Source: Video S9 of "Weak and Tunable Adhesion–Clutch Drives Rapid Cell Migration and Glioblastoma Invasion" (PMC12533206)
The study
The authors study how cells transmit force to their surroundings as they migrate, using mouse bone marrow-derived dendritic cells and glioblastoma cells. They examine shootin1b, a proposed linker between actin filaments and the adhesion molecule L1, and compare it with integrin-based adhesion, in which talin is the linker.

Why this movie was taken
It compares wild-type (WT) and shootin1b knockout (KO) dendritic cells carrying control RNAi or talin1 RNAi. Cells are in a 3D mix of collagen gel and Matrigel in a chemotaxis chamber, with the chemoattractant CCL19 added on one side (the side is not labelled in the frames). Filming began one hour after the gradient was applied. The first frame shows WT cells, the last shootin1b KO cells; in each, control RNAi is above and talin1 RNAi below. Each condition has a bright-field panel with EGFP (green, marks cells carrying the RNAi vector) and a Hoechst panel (nuclei) in which a green line traces the path. Images were taken every 1 min; the paper's figure shows 90 min tracks. No clock or scale bar is visible.

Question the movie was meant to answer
How do cells of each genotype and RNAi treatment move under the CCL19 gradient, in path, speed and direction?

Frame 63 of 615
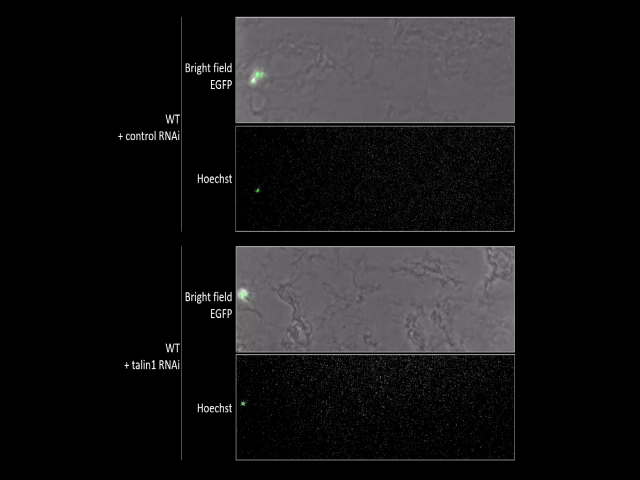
Each of these two dendritic cells is working out how to grip a three-dimensional mesh of collagen and Matrigel, whose fibre bundles appear as the branching texture around them. In other work, mature dendritic cells sense CCL19 through the receptor CCR7, which biases actin assembly toward the source. Polymerising actin pushes the leading edge forward and flows rearward, while myosin II contraction helps bring the bulky nucleus through the pores. Pushing yields traction only if the flowing actin is coupled to the surroundings. Talin makes that link through integrins, and shootin1b is proposed to make it through L1. Dendritic cells can also move through confining matrix with little integrin adhesion, so losing talin1 need not stop them. Crossing talin1 knockdown with shootin1b knockout tests which coupling matters.

Both cells here are wild type, so shootin1b should be present. EGFP shows that each carries its RNAi vector, but not how much talin1 remains. The control cell is elongated into two lobes, perhaps already polarised or squeezing through a gap, whereas the talin1 RNAi cell is more compact. One shape each cannot establish a talin effect. Each nuclear track is still little more than a point, so speed and direction, including where CCL19 lies, cannot yet be read.

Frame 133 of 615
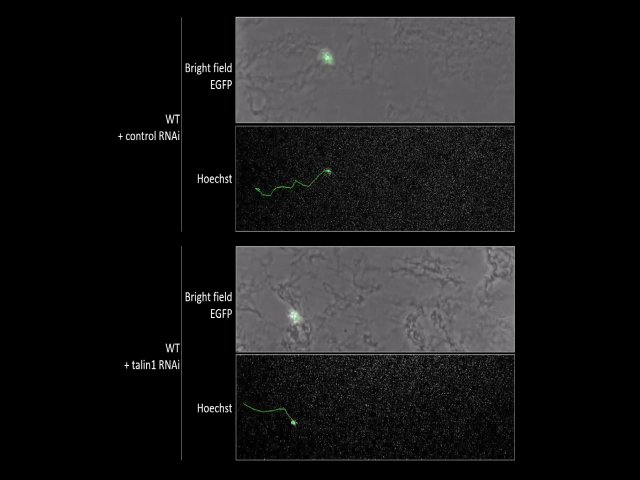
Both wild-type cells are migrating persistently, advancing the same way along the long axis of the field, so CCL19 probably lies ahead of them. The unchanged opening images look like a held still, so they don't show a migratory pause. The control cell has changed from its two-lobed form to a more compact one, so that elongation was transient. Its zigzag nuclear path with continued net progress fits a CCR7-guided cell repeatedly choosing pores, though the choices themselves are not resolved.

The talin1 RNAi cell also moves well, covering roughly two-thirds of the control's path. It turns sharply where it meets a thick fibre bundle and then moves along it, perhaps deflected or guided by contact. Residual talin1, shootin1b–L1 coupling or adhesion-independent squeezing could each sustain its traction. The slower progress could reflect weaker integrin coupling, the obstacle or ordinary variation between cells; one cell each cannot decide.

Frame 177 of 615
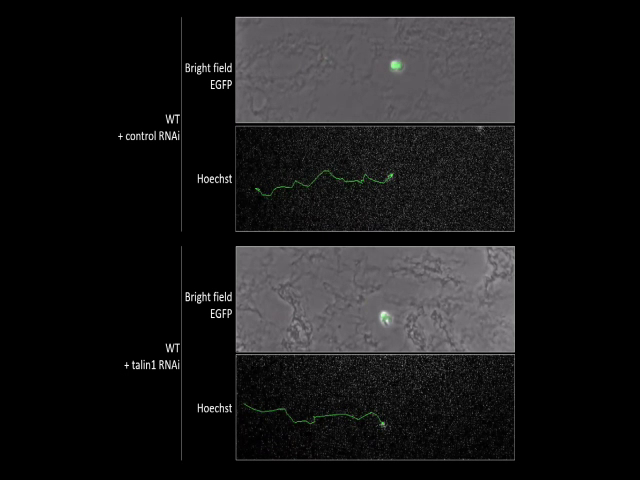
The talin1 RNAi cell has made up its lag, so its earlier shortfall was not a lasting loss of speed. It barely advances at first while against the fibre bundle, its body drawn out obliquely, then comes free and crosses the sparser gel as a compact cell. It covers more ground than the control over this interval, and the two net displacements are now about equal. That favours the bundle as the cause of the delay over a general traction defect, although knockdown remains unverified.

Both cells still head the same way, fitting a shared CCL19 cue. The control keeps advancing through abrupt sideways steps, and the talin1 RNAi cell turns aside as it nears the next bundle, so both probably negotiate local matrix without losing overall direction. Their compact shapes resemble amoeboid migration, but protrusions and actin flow are not resolved. Shootin1b–L1 coupling could be supplying traction here; the knockout cells are needed to test that.

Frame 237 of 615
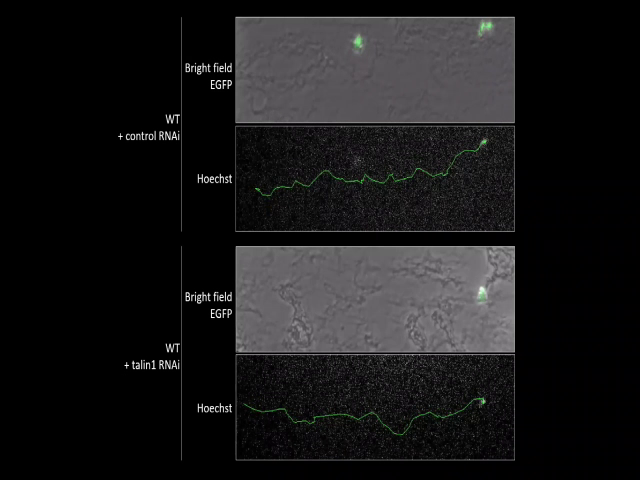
The wild-type cells keep up chemotaxis under both RNAi treatments, and the talin1 RNAi cell now matches or slightly exceeds the control's net displacement. It runs into the next fibre bundle, turns steeply along its flank and slows as it crosses the top, then moves quickly through the sparser gel beyond. Local matrix therefore again seems to set its pace. By the end it is drawn out sideways beside another bundle, its track hooking slightly.

The control cell alternates between compact and stretched forms. A dim lobe first extends straight ahead of the nucleus and the body then rounds up farther along, which probably reflects protrusion followed by contraction that pulls the nucleus through. A second lobe, reaching ahead and to one side, is not followed: it disappears as the cell stretches toward the opposite side and climbs that way. The cell therefore seems to try routes and abandon some, so a protrusion need not commit the nucleus. The earlier two-lobed shape was likely one phase of such probing.

A second EGFP-positive control cell enters behind and travels the same way, strengthening the case for a shared CCL19 cue. Another lingers at the field's edge, so even cells given the same treatment differ.

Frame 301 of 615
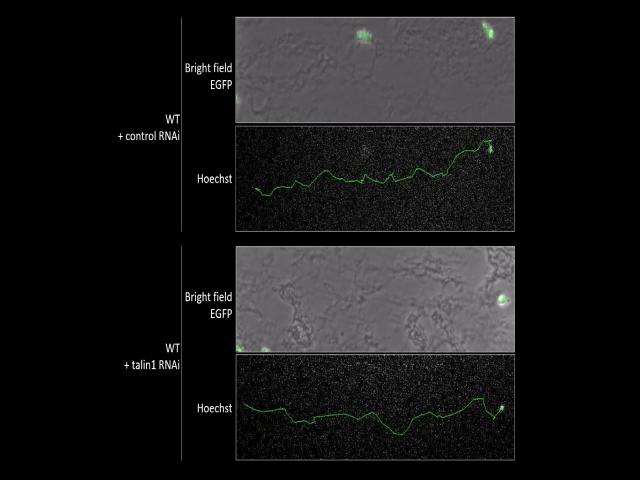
The wild-type cells finish their tracks still advancing overall toward the presumed CCL19 source, whether or not they carry talin1 RNAi. The talin1 RNAi cell's slight hook was the start of a detour: it moves steeply along the flank of the bundle, then turns forward again past it, ending compact and round. Losing and then recovering its heading suggests that gradient sensing and the ability to repolarise are intact. The control cell makes a sharp sideways turn near the end and is stretched along that new direction, with little forward gain.

Both cells then stay fixed, but so does everything around them, so this is a held last image, not arrest. Final net displacement is about a tenth greater for the talin1 RNAi cell, so this pair shows no migration defect. Shootin1b–L1 coupling could be compensating, but so could residual talin1 or low-adhesion squeezing. The knockout cells will test whether shootin1b is needed.

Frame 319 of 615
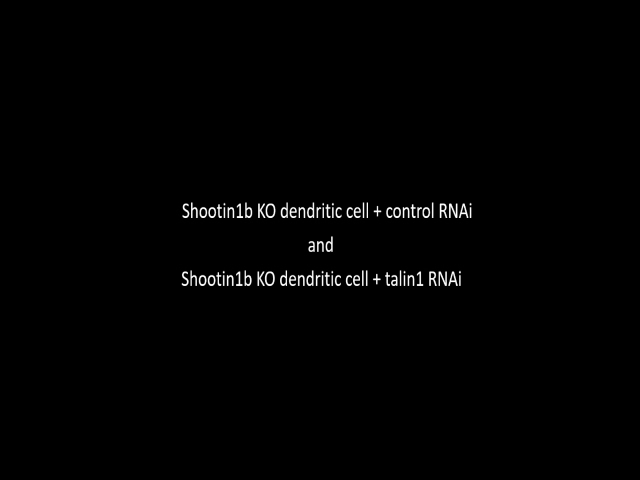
The wild-type cells show nothing new here: their held last image gives way to a title announcing shootin1b knockout dendritic cells, so no cell behaviour can be read from this interval.

The comparison ahead removes the proposed actin–L1 linker. Knockout cells given control RNAi should still have talin1 to couple flowing actin to integrins, whereas those given talin1 RNAi should have both linkers reduced. If shootin1b carries most of the traction, both knockout cells should make less headway than the wild-type pair. If the two linkers compensate for each other, the doubly depleted cell should fare clearly worse. If squeezing through pores is enough, both should still advance well. Slow but well-directed paths would point to weak force transmission, while wandering at normal speed would suggest faulty steering, although poor grip could also make a path less straight. Local fibre bundles may again affect pace.

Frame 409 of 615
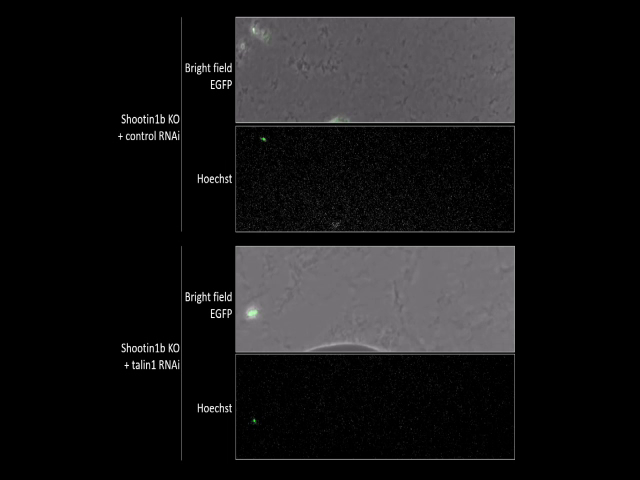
The shootin1b knockout dendritic cells come into view with little or no recorded travel, so their traction can't yet be judged. The control RNAi cell has only a short oblique nuclear track, and the talin1 RNAi cell little more than a point. That is not evidence of slow migration, because the wild-type sequence opened with a held image and this one may too.

The control RNAi cell is irregular, with a dim lobe beside its brighter EGFP region, so losing shootin1b has not stopped it from deforming or perhaps protruding. The talin1 RNAi cell is compact and round. This could reflect poor anchorage with both linkers reduced, but the migrating wild-type cells often looked the same.

Both gels look finer, with fewer thick bundles than the wild-type fields, so obstacles may affect pace differently. The large rounded boundary near the talin1 RNAi cell's possible route, perhaps a bubble or gel defect, could also divert it.

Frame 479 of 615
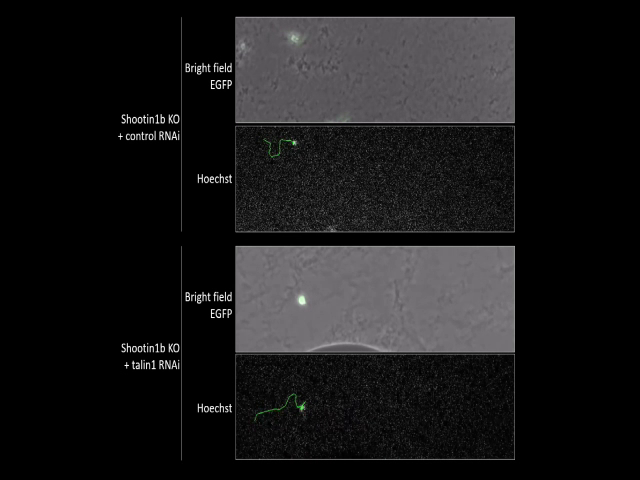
Both shootin1b knockout dendritic cells can migrate, and both make net progress in the direction the wild-type cells took, so neither shootin1b loss nor its combination with talin1 RNAi abolishes movement or gross CCL19 steering. The opening stillness was again a held image. When it ends, the talin1 RNAi nucleus has already jumped well forward along a ready-drawn track, so part of its early run was skipped and the two cells' distances at this moment are not a fair speed comparison.

The control RNAi cell spends much of its travel sideways: it moves steeply away, crosses, climbs back and only then heads forward, so its path is nearly twice its net gain. The talin1 RNAi cell's skipped stretch is fairly straight. It then veers and stretches obliquely beside a fibre strand, comes back sideways, rounds up and nearly stalls, its nucleus jittering in place. New images keep arriving while it sits there, so the stall belongs to the cell. With both linkers reduced, its actin flow may be slipping without generating traction, but a tight pore or a normal pause would look the same. The wild-type talin1 RNAi cell also slowed at fibre bundles and recovered, so whether this cell resumes matters more than the stall itself.

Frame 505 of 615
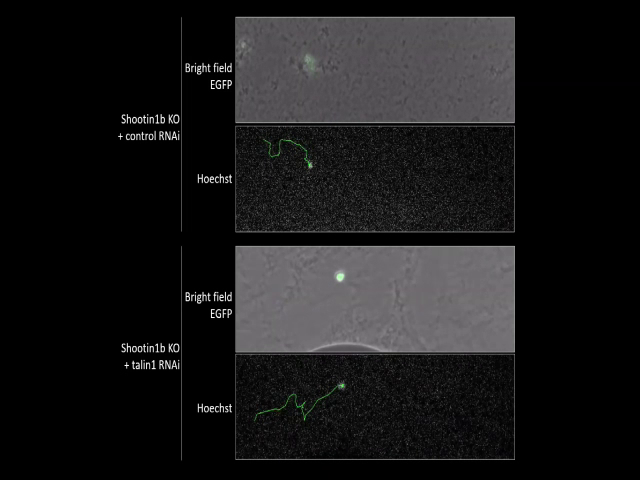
The shootin1b knockout cell carrying talin1 RNAi breaks out of its stall, so the pause was not a lasting loss of traction. It first makes a short, steep sideways excursion, then reverses sharply and runs obliquely forward. During the excursion a dim lobe already extends from its far end, on the side it will reverse toward. The cell then elongates along the new heading, with a bright EGFP focus leading and the nucleus farther back. The lobe was probably the protrusion that set the new route, with the nucleus brought along after it. The cell then rounds up and slows again in apparently open gel, with no thick bundle visible to explain it. Residual talin1 or low-adhesion squeezing could power the run; intermittent grip or unseen small pores could explain its stop-and-go pace.

The control RNAi knockout cell gains less than half as much forward ground. It curves sideways into a patch of denser matrix, where its body broadens, its EGFP dims (perhaps partly from a focus change) and its nucleus slows. Retained talin1 therefore gives it no visible advantage here, though the patch may be impeding it, and these are single cells.

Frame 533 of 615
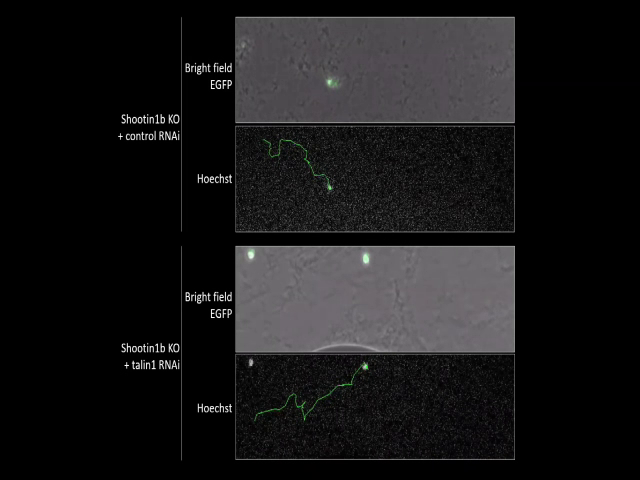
Both shootin1b knockout cells keep moving, but each spends about as much of its travel going sideways as forward, and they veer in opposite directions. A shared CCL19 cue would not explain that split, so local pores, uneven grip or weak steering are more likely.

The control RNAi cell leaves the dense patch, its body compact and its EGFP bright again, so its slowing there was temporary. It moves steeply aside, forward, then steeply aside once more. The talin1 RNAi cell first creeps forward, with a faint lobe flanking its bright body. It then elongates and climbs rapidly toward that side before stalling as a short oval cell, its nucleus turning back slightly. The lobe was probably a protrusion preceding the turn.

Over this interval the two cells travel about equally far, so the control cell's earlier lag isn't a fixed difference in pace, although its whole path is still only about two-thirds as long as the talin1 RNAi cell's. Talin1 RNAi adds no obvious deficit here. A second EGFP-positive talin1 RNAi cell comes in near the rear late in the interval and has barely advanced so far.

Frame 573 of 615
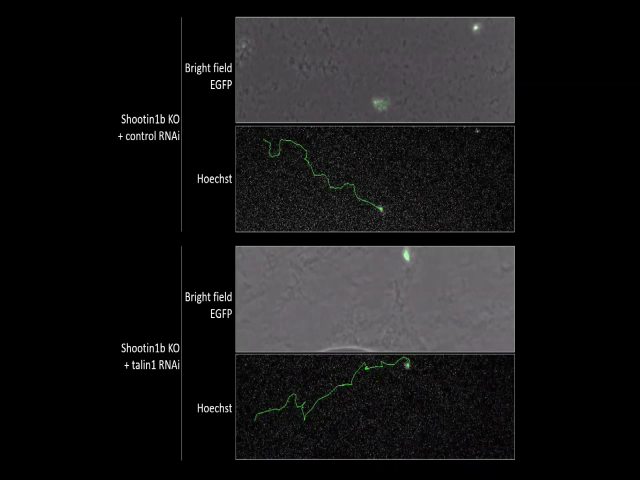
Both shootin1b knockout cells now go more forward than sideways, the control RNAi cell gaining about a quarter more ground, so the earlier veering was not a lasting loss of direction. This weakens the case for faulty steering and leaves uneven grip or local pores as likelier causes.

The talin1 RNAi cell stays stalled for about half the interval, yet its body lengthens and shortens modestly, between about 1.3 and 1.8 times as long as wide, while its nucleus hardly moves. It is therefore still deforming, perhaps probing for a pore, without gaining traction. It then runs quickly forward and ends stretched sideways, its nuclear track hooking back. Residual talin1 or low-adhesion squeezing must still be able to move it. The other talin1 RNAi cell, which had barely advanced, also goes forward and off sideways, so double depletion does not hold either cell in place.

The control RNAi cell advances more steadily. Midway it elongates, a dim lobe reaching obliquely aside, and its body and nucleus then turn steeply that way before heading forward again, which suggests that the protrusion chooses the route and contraction brings the nucleus after it. Retained talin1 might smooth its progress, but one cell each cannot show that.

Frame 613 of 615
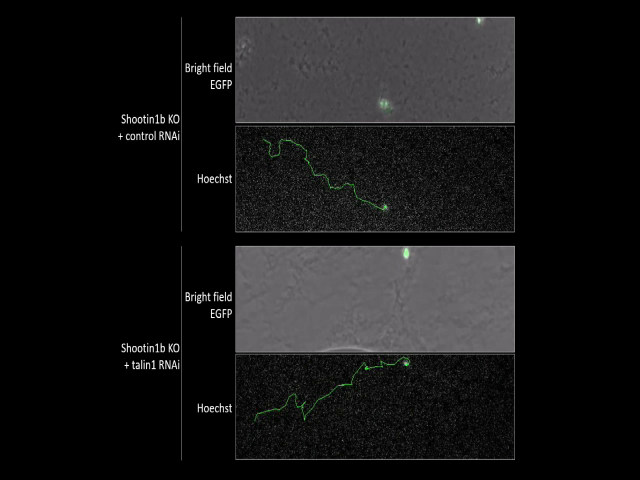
The shootin1b knockout cells end with only small movements, after which everything around them freezes too, so this is a held last image, not arrest. The talin1 RNAi cell shortens from its sideways stretch but stays oval, and its nucleus slips slightly back, so its final hook gains no forward ground. The control RNAi cell contracts from a broad, irregular shape and edges forward, a dim lobe remaining beside its brighter EGFP body. A neighbour in that gel, with at most faint EGFP, moves mostly sideways to the field's edge, so local routes still vary under the shared gradient.

Both tracks run clearly forward overall, but each is about 40–50% longer than its straight-line displacement, against about 20–30% for the wild-type pair. The talin1 RNAi cell finishes roughly 15% farther from its start, so talin1 RNAi adds no visible deficit in either genotype's pair. That fits other work in which talin1-null dendritic cells migrated comparably to controls toward CCL19 in collagen gels (PMC12307229). Talin–integrin coupling may therefore matter little here, with low-adhesion squeezing or another linker sufficing, though knockdown is unverified. Whether shootin1b loss slows cells needs speeds measured across many tracks on matched time and length scales.

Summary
Dendritic cells probably read CCL19 through CCR7, which biases actin assembly toward the source. The pushing gives traction if talin–integrin or the proposed shootin1b–L1 link grips the matrix, while squeezing through pores can need little adhesion. In the wild-type pair, held still at frame 63 and moving by 133, both cells advanced the same way with abrupt sidesteps. The talin1 RNAi cell was delayed beside a fibre bundle, caught up by 177 and finished slightly ahead by 301. The control cell sent one lobe ahead and followed it, then lost another and turned the opposite way (177–237).

The shootin1b knockout pair, held still at 409 and moving by 479, also went forward, but with loops, reversals and stalls. The talin1 RNAi cell stalled near 479, ran forward by 505, then alternated stalls and runs. The control RNAi cell slowed in dense matrix at 505 and recovered by 533. Both pairs ended as held images. Actin flow, adhesions and remaining talin1 were never visible.

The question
The movie answers partly. Wild-type cells with either RNAi take fairly direct paths along the field, only about 20–30% longer than their displacement (301). Shootin1b knockout cells keep the same overall direction, but their paths are 40–50% longer than their displacement, and they end obliquely off to opposite sides (613). If scale and duration match, as the 90 min tracks suggest, their forward gain is only about half to two-thirds of the wild-type cells', so shootin1b loss probably slows net progress. The study's companion movie in uniform CCL19 points the same way: its knockout nucleus stays within a span about a quarter to two-fifths as wide as the wild type's. Talin1 RNAi causes no visible deficit in either genotype, in line with talin1-null dendritic cells elsewhere (PMC12307229). With one main tracked cell per condition, different gels, unverified knockdown, no clock, scale or marked source, and playback that skips images unevenly, speed and steering effects remain unproven.

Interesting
1. The knockout talin1 RNAi cell changes shape while its nucleus barely moves (533 to about 550), then runs. Its actin may be slipping without grip, or its nucleus may be stuck in a pore. The stall is clear; its cause is uncertain. Imaging actin flow, bead displacement in the gel and nuclear shape together would separate these.

2. Fibre bundles seem to set the pace and turns of the wild-type talin1 RNAi cell (133–301). Contact guidance could work without strong integrin coupling, or bundles may simply block the way. I am moderately confident of the association. Gels of controlled pore size and fibre alignment, with and without a gradient, would test it.

3. Shootin1b knockout cells veer more while keeping a forward bias (505–613). Uneven grip could let local pores override the CCL19 cue, or polarity could be less stable. My confidence is low. Many tracks in uniform microchannels with forks, with shootin1b re-expressed as wild type or an L1-binding mutant, would test it.

